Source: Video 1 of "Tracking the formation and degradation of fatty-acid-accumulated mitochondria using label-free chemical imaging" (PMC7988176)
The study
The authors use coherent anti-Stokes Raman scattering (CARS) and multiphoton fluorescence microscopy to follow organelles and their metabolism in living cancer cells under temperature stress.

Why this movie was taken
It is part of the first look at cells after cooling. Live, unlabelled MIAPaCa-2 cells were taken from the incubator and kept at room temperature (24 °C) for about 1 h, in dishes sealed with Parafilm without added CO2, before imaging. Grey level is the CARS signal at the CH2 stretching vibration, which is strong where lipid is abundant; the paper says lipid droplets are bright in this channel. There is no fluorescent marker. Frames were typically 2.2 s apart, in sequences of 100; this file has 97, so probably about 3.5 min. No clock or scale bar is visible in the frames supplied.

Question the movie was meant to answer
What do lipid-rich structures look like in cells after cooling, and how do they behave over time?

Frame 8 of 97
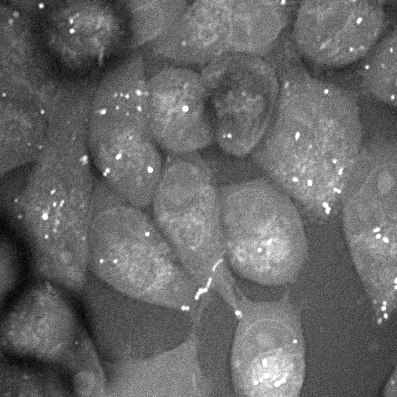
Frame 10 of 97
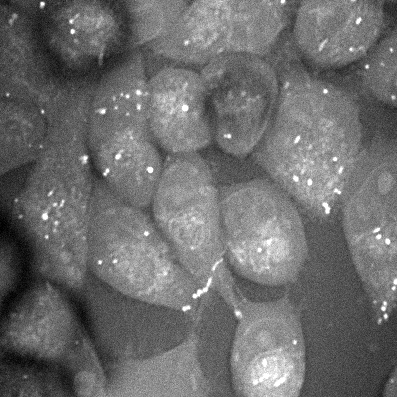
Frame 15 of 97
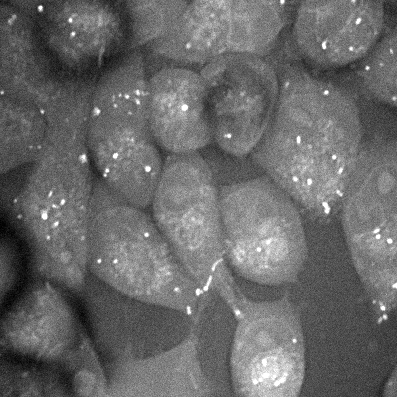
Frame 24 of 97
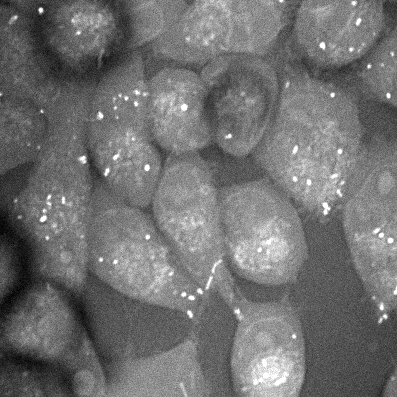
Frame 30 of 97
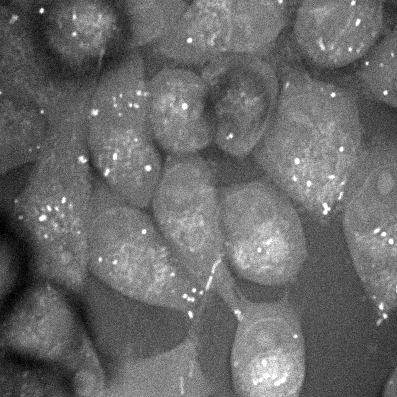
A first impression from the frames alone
Lipid beads line a narrow strand between cells, a possible route for droplet sharing. Seen: at frames 6-11 beads and rods form one nearly continuous line from the tapered cell's tip to the point where several cells meet. At frames 10-15 one bead leaves this line and runs into the tapered cell. Later (about 61-97) two small beads stay strung between the tip group and the rods, nearly fixed, while the tip droplets only a short distance away keep reshuffling. Inference: the beads occupy a thin process or bridge that confines them, and it may connect two cytoplasms. The notes treat this as crowding within a narrow process and do not ask whose process it is or whether lipid could cross. Overlapping processes of separate cells are an equally good explanation, and no bead is seen crossing a defined membrane.

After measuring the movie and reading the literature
Lipid beads shuttle near a cell's narrow tip
In one cooled cancer-cell junction, bright lipid beads and rods line up where several cells meet and a few beads move between that line and the tip of one cell; this is most easily read as traffic in that cell's own thin end, and nothing in the movie shows lipid crossing between cells.

What cannot be settled comes first. The movie has no membrane label, no depth series and no cargo label, so it cannot say which cell owns the line of beads. A brightness test of the path came out mixed. Everything below concerns one junction in one recording.

Where a tapered cell, its middle neighbour and a process meet, beads and rods do form a nearly continuous curve in frames 6-11, about 55 px, roughly 12 µm. One bead leaves it and runs about 4 µm into the tapered cell by frame 15. Drift is below a pixel and the denoised copy agrees.

There is more traffic than first described. A second bead enters the tip in frames 21-33, and one, B, goes outward in frames 59-69: two clear moves in, one out. Bead A only hops 6-7 px along the line in frames 44-47, having come off the rod end earlier. A and B are the 'fixed' strand beads. A is still; B moves 1.6 px per ten frames, like a bead at the tip's edge (1.3 px). The fixed-strand contrast is weak.

I favour, at about 55%, the tapered cell's own thin end overlapping its neighbour. Bead exchange with the tip fits that. So does source Fig. 5A, where a solitary tapered cell at 37 °C also has dots crowded in its tip. Against it, background along the path dips to 117, not as far as the visible seam (110-113) but not flat; it rises to 144 at the rods; and the decisive stretch has no bead-free frame. The rods lie beyond the extrapolated seam and never enter the tapered cell. Two cells overlapping in depth is a serious rival, about 28%.

For lipid sharing there is no positive evidence: no crossing of a defined boundary, none in the strand to the lower cell by a test that detects beads where they pass, and none just beyond the rods. Those negatives cover about 3.5 minutes. No independent junction was available in five other movies.

The source paper shows this very junction in Fig. 1C-G and Video 2, and names the rods fatty-acid-loaded mitochondria. Ownership and transfer are not discussed. Droplets in cell bridges are published, nearest in endothelial cells with CARS (PMC4476149) and in prostate cancer cells (PMC11762852); untreated MIA PaCa-2 cells form negligible nanotubes (PMC6013499). What is left is ordinary organelle traffic; a membrane label with a z-stack would settle ownership.

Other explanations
1. Two overlapping cells: rods in the middle cell's tail, beads in the tapered tip, meeting only in projection: about 28%. For: rods stay on the middle-cell side; brightness step from 117 to 144; seam extrapolates to about bead A. Against: two beads run from the rod end into the tip and would have to have only lain over it.
2. The rods lie in the process of the flat lower-left cell: about 8%. For: roughly in line with the rod axis, 3-6 px off. Against: no bead enters it in 97 frames.
3. Open bridge or tunnelling nanotube joining two cytoplasms: about 5%. For: lipid droplets as bridge cargo elsewhere. Against: 0 crossings of a defined boundary; none just beyond the far end; untreated MIA PaCa-2 cells form negligible nanotubes.
4. Beads outside the cells in the cleft: about 3%; runs deep into the cell argue against it.
5. Imaging artefact: about 1%; drift, denoised copy and frame-by-frame paths argue against it. Saturation limits lipid amounts, not positions.

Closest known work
PMC7988176 (source, opened): same junction, rods followed; no statement on ownership or transfer.
PMC4476149 (opened, passages), nearest for the proposed idea: lipid droplets as tunnelling-nanotube cargo in endothelial cells, moving both ways, with CARS. Same: CARS-bright droplets in thin structures. Different: connections there defined by actin/tubulin staining; none shown here.
PMC11762852 (opened, passages): droplets and mitochondria carried in F-actin-positive bridges between prostate cancer cells. Different: labelled bridges, transfer seen.
PMC6013499 (opened, passages): nanotubes in pancreatic cancer lines; negligible in untreated MIA PaCa-2. Different: no lipid cargo in the passages read.
PMC5362504 (listing only): mitochondrial transfer between bladder cancer cells.
Left as new: only the count of bead moves at this one junction.

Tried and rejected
Seam test along the bead path against the visible seam: mixed, and blind at x 201-206; my earlier reading of a flat, seam-free path was too strong. Lipid balance between line and tip: bright area rises early in both zones and fluctuates strongly with saturation, so unreadable. Bead-free ridge joining rods to bead A: broad ridge (144 against 125 and 117), could be the middle cell's tail. First-bead centroid tracking jumped to a neighbour, replaced by linked detections; the automatic link for bead B took the wrong bead, so its path rests on checks. Bead A as an arrival from the tip: rejected, it came off the rod end earlier. Fig. 1G times were not matched to frames.

